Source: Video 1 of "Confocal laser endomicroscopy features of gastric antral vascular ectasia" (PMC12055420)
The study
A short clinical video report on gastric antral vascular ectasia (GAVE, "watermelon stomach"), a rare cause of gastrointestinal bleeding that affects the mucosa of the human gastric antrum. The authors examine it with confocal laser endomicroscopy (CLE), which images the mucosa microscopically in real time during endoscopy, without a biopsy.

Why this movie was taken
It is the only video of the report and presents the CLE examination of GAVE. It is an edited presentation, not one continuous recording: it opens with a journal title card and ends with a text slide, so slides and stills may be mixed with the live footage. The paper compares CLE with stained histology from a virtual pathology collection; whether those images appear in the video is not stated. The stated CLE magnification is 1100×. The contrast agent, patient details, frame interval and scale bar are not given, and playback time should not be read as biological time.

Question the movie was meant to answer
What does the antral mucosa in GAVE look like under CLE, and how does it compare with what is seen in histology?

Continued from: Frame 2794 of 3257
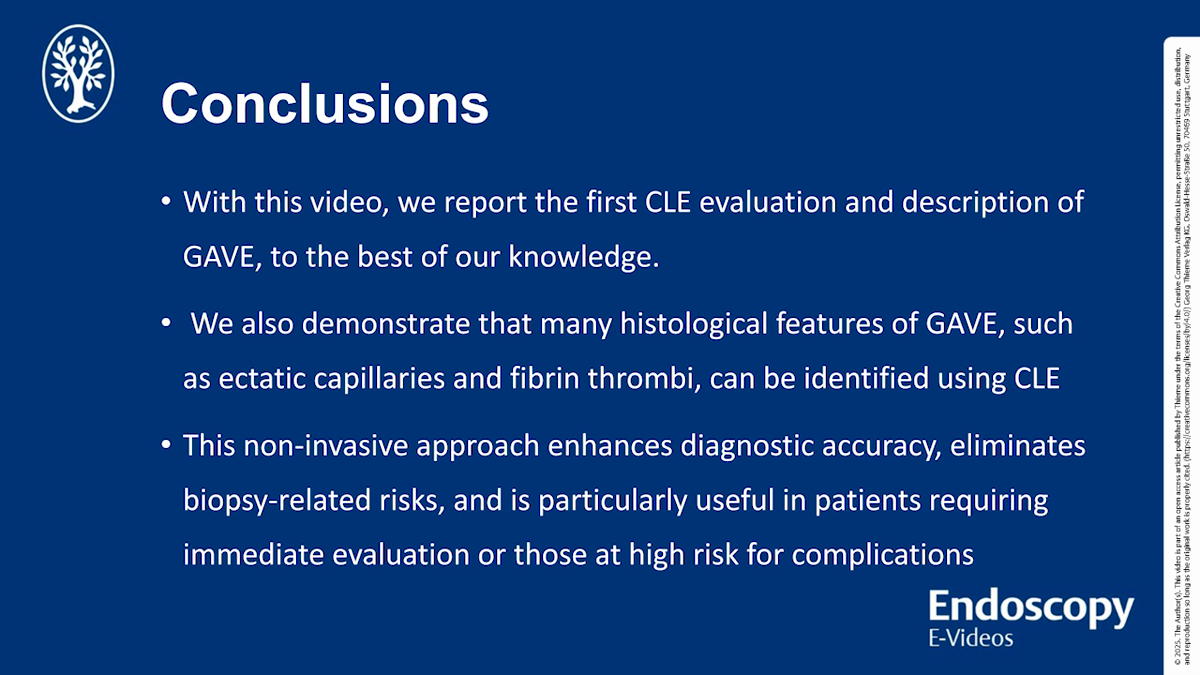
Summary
The antral mucosa works as stromal cores, fed by capillaries and wrapped in columnar foveolar epithelium that separates blood from the gastric lumen. Slides fill the opening; living tissue flickers up near frame 961 and stays by frame 981. The dye, probably fluorescein, marks leaky stroma, plasma and luminal fluid or mucus, while epithelium and packed red cells mostly exclude it.

From frames 1051 to 1450 the cores, comb-like columnar cells and branching grooves became recognisable. Dye-filled lumens appeared before frame 1198, opened as a channel just before the blackout at frame 1380, and were plain by frames 1618–1695. They are smoother and sharper-edged than the stromal cores.

A looping band appeared before frame 1198. Bands 12–20 µm wide at frame 1261, files of red cells before frame 1450, cell-filled profiles about 25 µm wide before frame 2115, and a serpentine vessel and a 25–30 µm disc before frame 2465 favoured patchy ectasia. Epithelial sleeves looked thick by frame 2465, and before the conclusions slide at frame 2794 dye lay between epithelial cells. Changes between views mainly reflect probe sliding, new sites and optical depth, not disease progression. No streaming blood was seen; in the one vessel followed, before frame 1861, the packed bodies hardly moved.

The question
The movie answers the question partly. Under CLE, GAVE mucosa shows bright stromal cores within dark epithelial sleeves (frames 1450 and 1695) and patchily widened, tortuous capillaries packed with red cells (frames 1189, 1261, 1837 and 2311). These agree with the ectasia known from histology. Fibrin thrombi, labelled around frame 2115, are less secure because packed or standing red cells also exclude dye. Thick epithelium (frames 2115 and 2465) fits hyperplasia, but the labelled site probably returns near frame 2737, where a honeycomb of cell outlines shows it cut obliquely. Fibromuscular change was not convincingly seen; the stripes at frame 1401 are probably motion. No matched histology or normal antrum appears, so the comparison rests on the authors' text and other work.

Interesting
First, dye lies between foveolar cells and in the lumen (frames 1195, 1632, 1702 and 2575), perhaps because junctions leak locally. In other antral CLE, normal mucosa confined intravenous fluorescein and luminal dye was associated with intestinal metaplasia (PMC5590914), so leakage outward is plausible but not specific to GAVE. I am confident about its position and only moderately about its direction. Timed imaging from dye injection, with healthy controls and junction-protein staining of biopsies, would test this.

Second, enlarged capillaries sit beside cores with narrow vessels or none visible (frames 1261, 1380 and 2465), so remodelling may be focal, perhaps following local mechanical stress. My confidence is low to moderate, since optical depth varies. Depth stacks mapped across folds and between the visible stripes, followed by CD31-stained biopsies, could separate focal disease from sampling.

Third, blood in one widened vessel seemed to stand or creep: its bodies kept their places to within about 2 µm between sampled views (frames 1777–1855). Slow flow could favour both red-cell stacking and the more uniform, clot-like wedge at frame 2115. My confidence is low to moderate, because probe pressure can stop flow and the playback rate is unknown. Holding the probe lightly on one vessel to track red cells, then staining targeted biopsies for fibrin and the platelet marker CD61, would test this.

